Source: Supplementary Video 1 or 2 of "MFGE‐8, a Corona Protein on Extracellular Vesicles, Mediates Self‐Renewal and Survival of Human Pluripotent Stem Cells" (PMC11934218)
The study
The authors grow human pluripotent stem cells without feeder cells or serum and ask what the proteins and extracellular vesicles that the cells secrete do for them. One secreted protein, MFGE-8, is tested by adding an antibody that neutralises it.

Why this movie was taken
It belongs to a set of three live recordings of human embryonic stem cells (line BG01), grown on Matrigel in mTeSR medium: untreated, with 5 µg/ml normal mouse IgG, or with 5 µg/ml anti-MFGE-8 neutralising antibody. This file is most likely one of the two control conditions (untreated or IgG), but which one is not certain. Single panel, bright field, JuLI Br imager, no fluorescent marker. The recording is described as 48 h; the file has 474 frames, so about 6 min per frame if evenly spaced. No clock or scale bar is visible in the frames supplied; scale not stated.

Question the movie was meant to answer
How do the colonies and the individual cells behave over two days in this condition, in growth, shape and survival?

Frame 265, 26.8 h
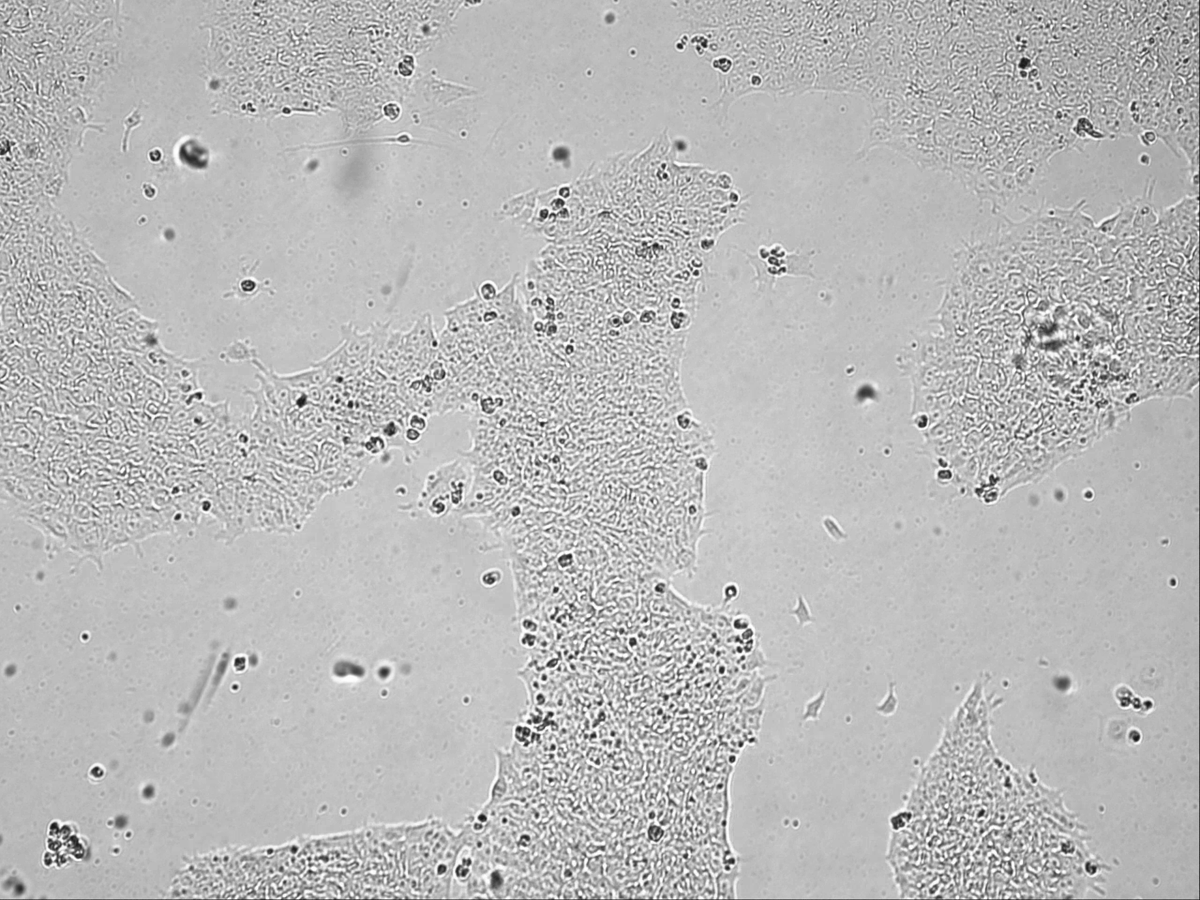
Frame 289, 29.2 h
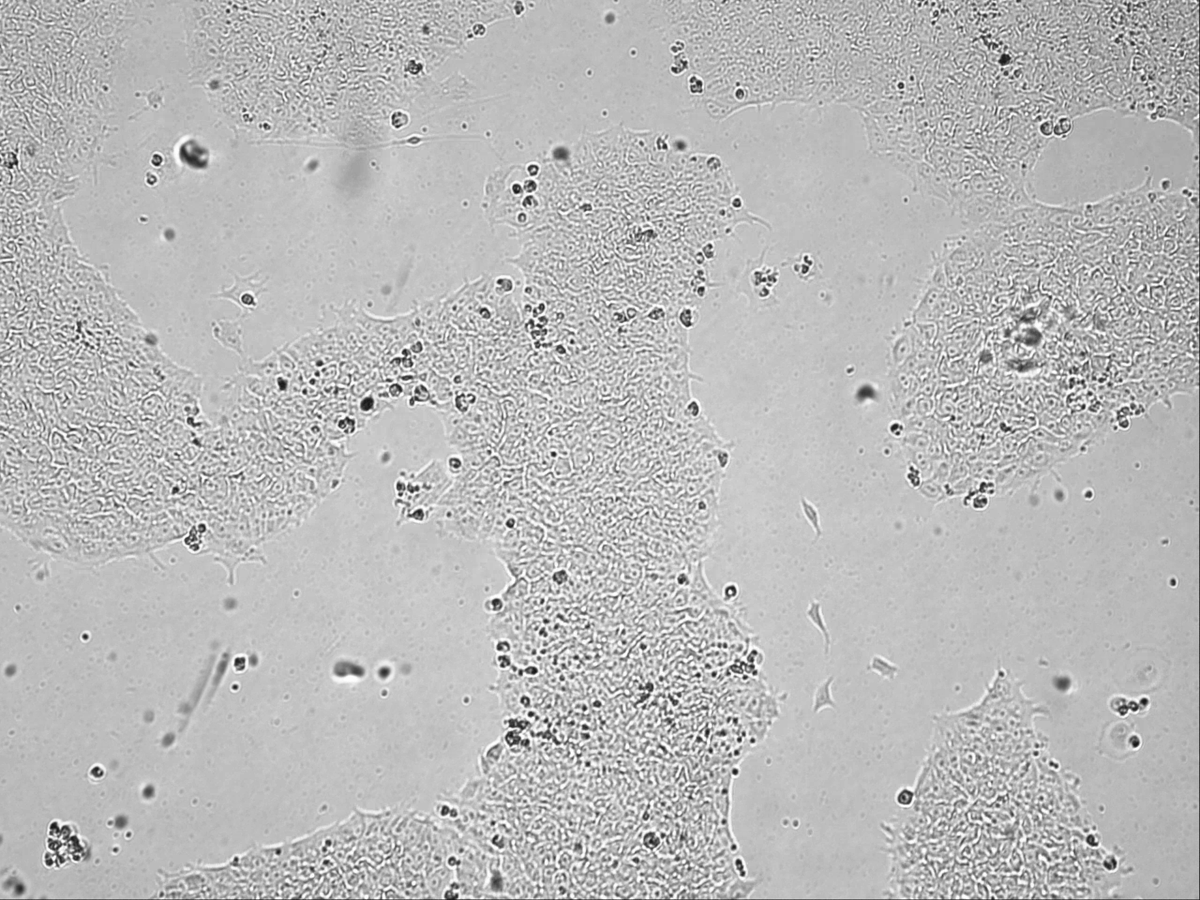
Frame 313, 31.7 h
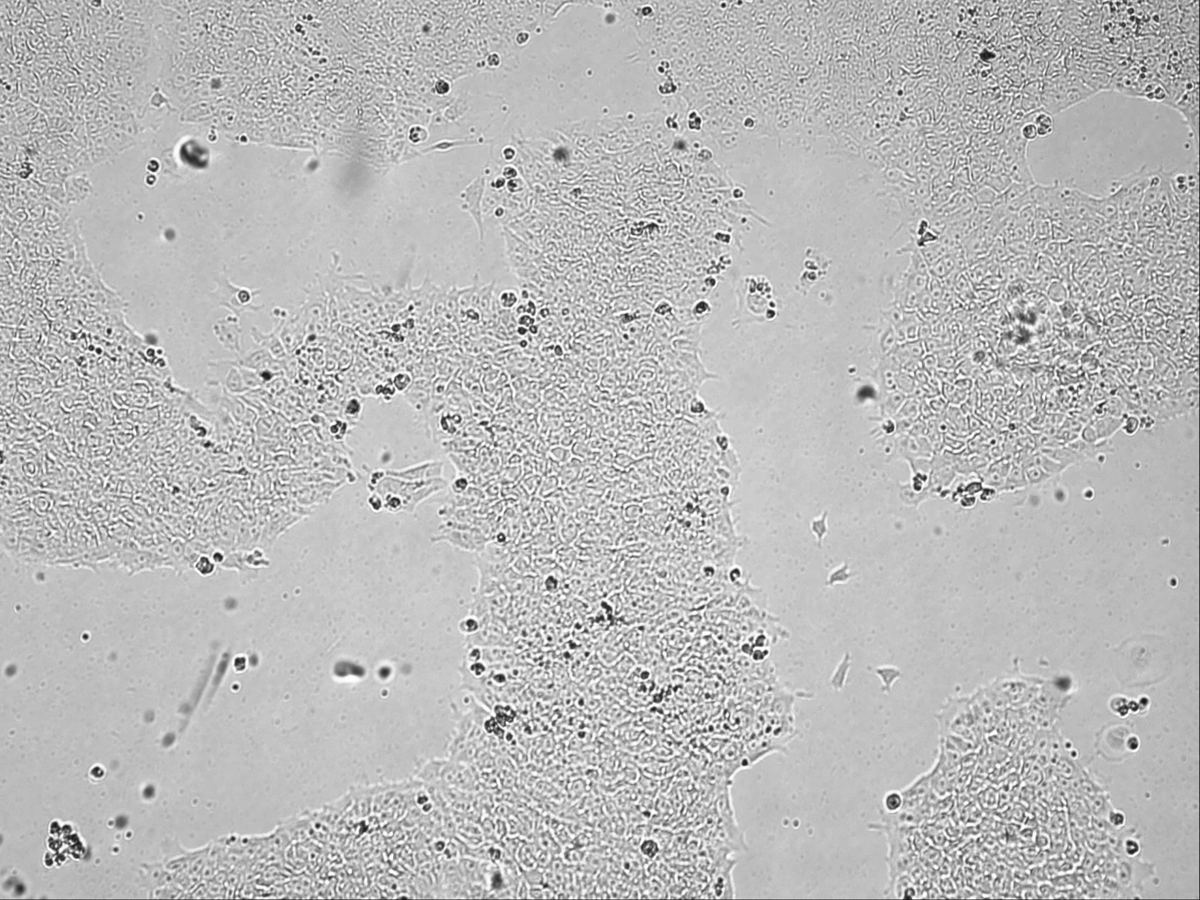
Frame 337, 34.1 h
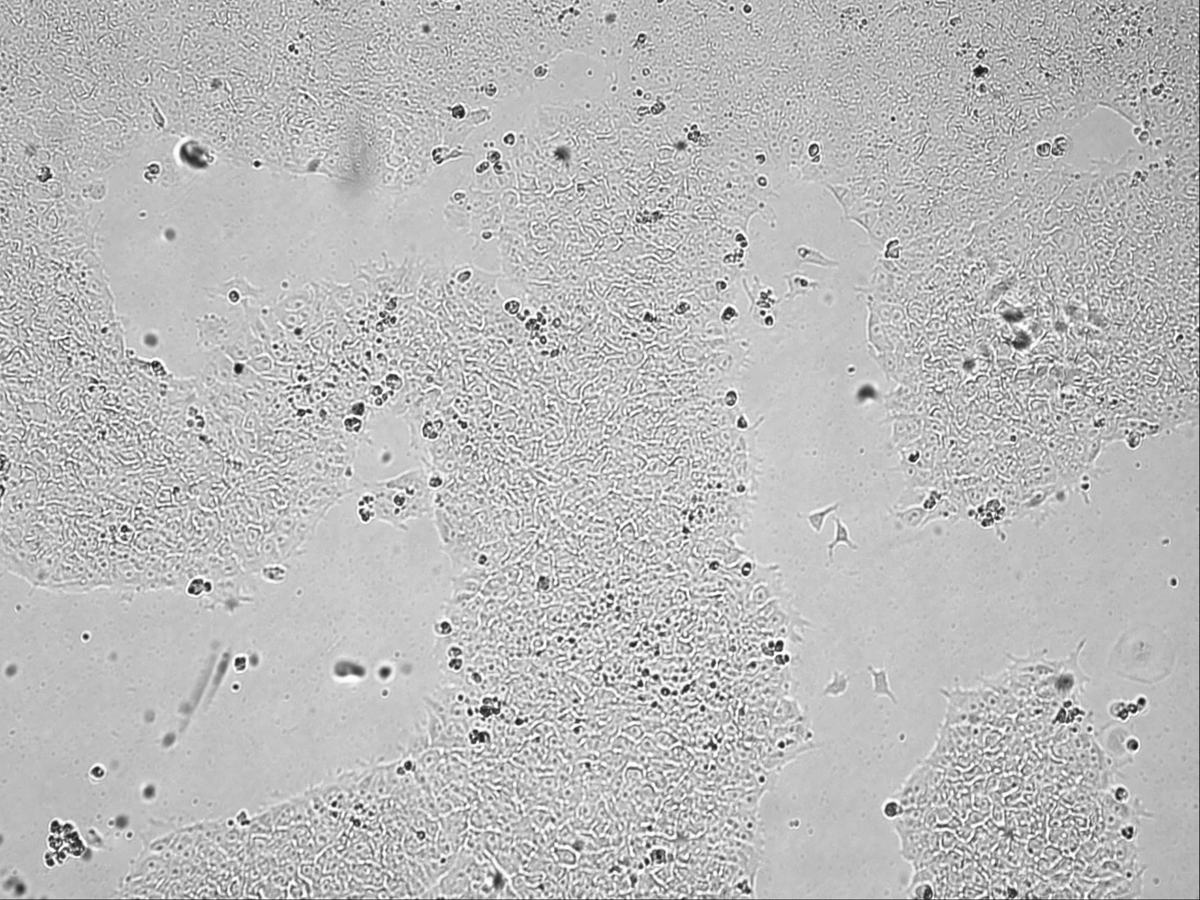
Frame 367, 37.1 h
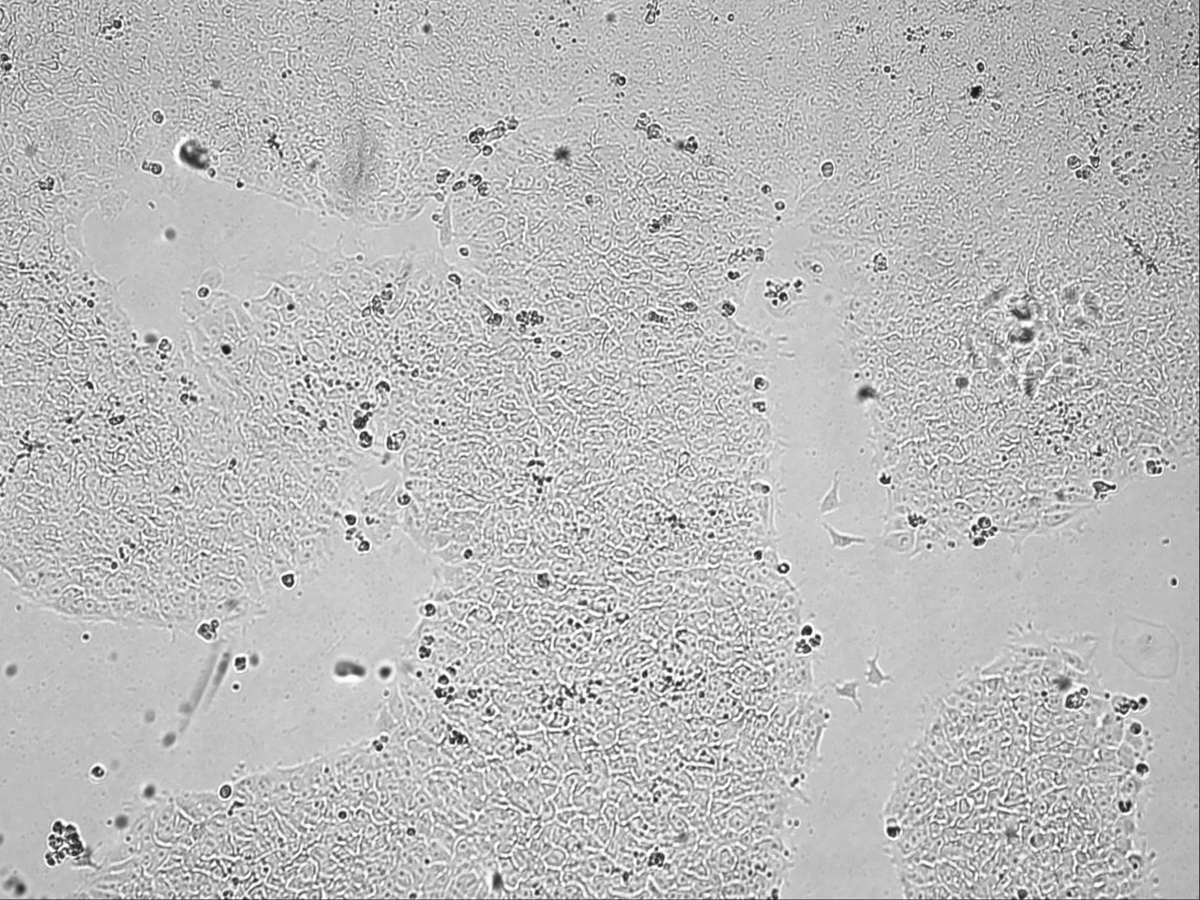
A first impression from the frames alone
Dead bodies that lay still for many hours are picked up and carried when a sheet edge reaches them. Seen: the remnant of the cell that shrank near 2 h stays on one spot until about 27 h, then moves outward with the sheet edge. A second round body, left by the retracting upper sheet near 15 h, also stays put until the opposite margin arrives at about 31-33 h and is then displaced outward with it. The lower-left debris clump holds its place for about 40 h and starts to shift as a coherent group from about 42-44 h. Other dark specks keep the same position even after cells cover them. Known: MFGE-8 can link phosphatidylserine to integrins. Inference: live edge cells bind or push corpses instead of overrunning or quickly engulfing them, and this could be an MFGE-8-dependent step. The immobile specks may be out-of-plane or optical dirt, so they are only a weak control.

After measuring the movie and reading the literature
Spreading stem-cell sheets move some loose dead bodies
In this movie four followed objects (three round, probably dead cells and one clump) lay still for many hours and were then carried off when the edge of a spreading stem-cell sheet reached them; similar pick-up occurs in both other movies, one of which looks like the MFGE-8-blocked one, so nothing here points to a special MFGE-8 step.

What cannot be settled comes first: no beads, stain, depth or file labels are available, so the cause of the movement and the role of MFGE-8 are untested.

The observation itself is real for the objects followed, 4 of 4. A round body left of the central sheet keeps its place within about 1 px from real image 15 to 43, then joins the margin near file frame 270 and ends about 145 px outward. A second, dropped by a retracting sheet, waits to about frame 300 and then travels some 140 px the other way. A third does not move for 65 real images and starts on contact. The lower-left clump, jostled earlier, travels steadily from about frame 423. Drift is below 1 px. The file holds only about 79 real time points, about 37 min apart if it lasts 48 h.

It is not a rule for all bodies. Six images after contact, 5 of 13 tracked bodies in this movie had moved more than 5 px, against 10 of 14 small sharp specks and 2 of 18 blurred spots; movement was outward for only 4 of 8 bodies. Many tracks were lost in the sheet. Three bodies moved 12-41 px before the sheet came, for reasons not checked. Loss of an object's original appearance at contact proved a poor measure, because covered blurred spots lose it too (26 of 36).

Selectivity for corpses is not supported. The never-moving blurred spots are outside the cell plane, and the sharp specks move at least as often as bodies here, though they may be dead-cell fragments. In focus, one spot was overrun and stayed while its neighbour moved. Clear pick-up occurs in both other movies: an edge-carried body and specks on a lone cell in the healthy one, and debris joining cells in the scattering, dying culture that is probably the antibody condition, where 9 of 14 tracked bodies and 7 of 16 specks moved and one touched body did not. That argues against a strict need for MFGE-8; a partial role remains possible.

The plain reading is that moving cells stick to or push what is loose; binding, pushing and uptake cannot be told apart.

The paper's text and Figure 4 use the movies for growth, death and shape, and do not report this; the image of Figure S3a could not be seen. The nearest known result is that spreading monolayers clear inert microparticles at their edge (PMC5691206), with epithelial pushing of apoptotic cells close behind (PMC13522565). What remains new is only the setting, which is of minor interest.

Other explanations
1. MFGE-8 bridging of phosphatidylserine on corpses to integrin on edge cells. FOR: known opsonin; the paper shows MFGE-8 acting through integrin alpha-v-beta-5 on these cells. AGAINST: pick-up persists (9/14 tracked bodies) in the probable antibody movie. Not excluded: block may be partial, identity is by phenotype, the sheet there breaks into lone cells so rates cannot be compared, and one touched body stayed. About 0.07.
2. Recognition of dead cells by other receptors. FOR: embryonic epithelia do this. AGAINST: no selectivity over specks in main; uptake cannot be seen. The specks may be apoptotic fragments, which weakens this objection. About 0.18, overlapping the best explanation.
3. Pure pushing. FOR: bodies sit at the very margin. AGAINST: bodies and specks also travel with lone cells. Cannot be separated from binding.
4. Drift, stage jumps or tracking error. Rejected for the four followed objects (<1 px drift, seen by eye); not rejected for every tracked object in the population counts.
5. Selectivity shown by immobile specks. Rejected for blurred ones, which are out of the cell plane. In focus, (177,489) stayed under the sheet while (207,488) moved.

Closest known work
PMC5691206 (passages read), nearest: the margin of a spreading cell monolayer takes up settled inert microparticles and clears the substrate. Same: an advancing edge collects settled objects without a death signal. Differs: small beads, internalisation shown by confocal, not hESCs or corpses. What is left as new is only the setting: bright-field cases of probable corpses moved by hESC sheet edges.
PMC13522565 (passages read): zebrafish epithelia push apoptotic targets with 'epithelial arms' (credited to Hoijman et al. 2021, not opened). Differs: in vivo, no free sheet edge.
PMC8085119 (passages read): mouse blastocyst cells engulf apoptotic neighbours; no carriage.
PMC4743914, PMC5428844 (openings only): hESC time-lapse; no corpse carriage in the openings. PMC11390485 (opening only): hair follicle stem cells clear dead cells.

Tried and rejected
474 frames as 474 time points (rejected). Blurred spots as a selectivity control (rejected). Loss of template correlation as proof of carriage (rejected: 26 of 36 blurred spots in main lose it too). Outward direction for all bodies (not supported: 4 of 8 in main). Comparison of pick-up rates with and without antibody (not made: sheets fall apart in the probable antibody movie, one movie per condition). Searches in checks gave no hESC corpse-carriage paper in titles or openings, which is weak evidence of absence.

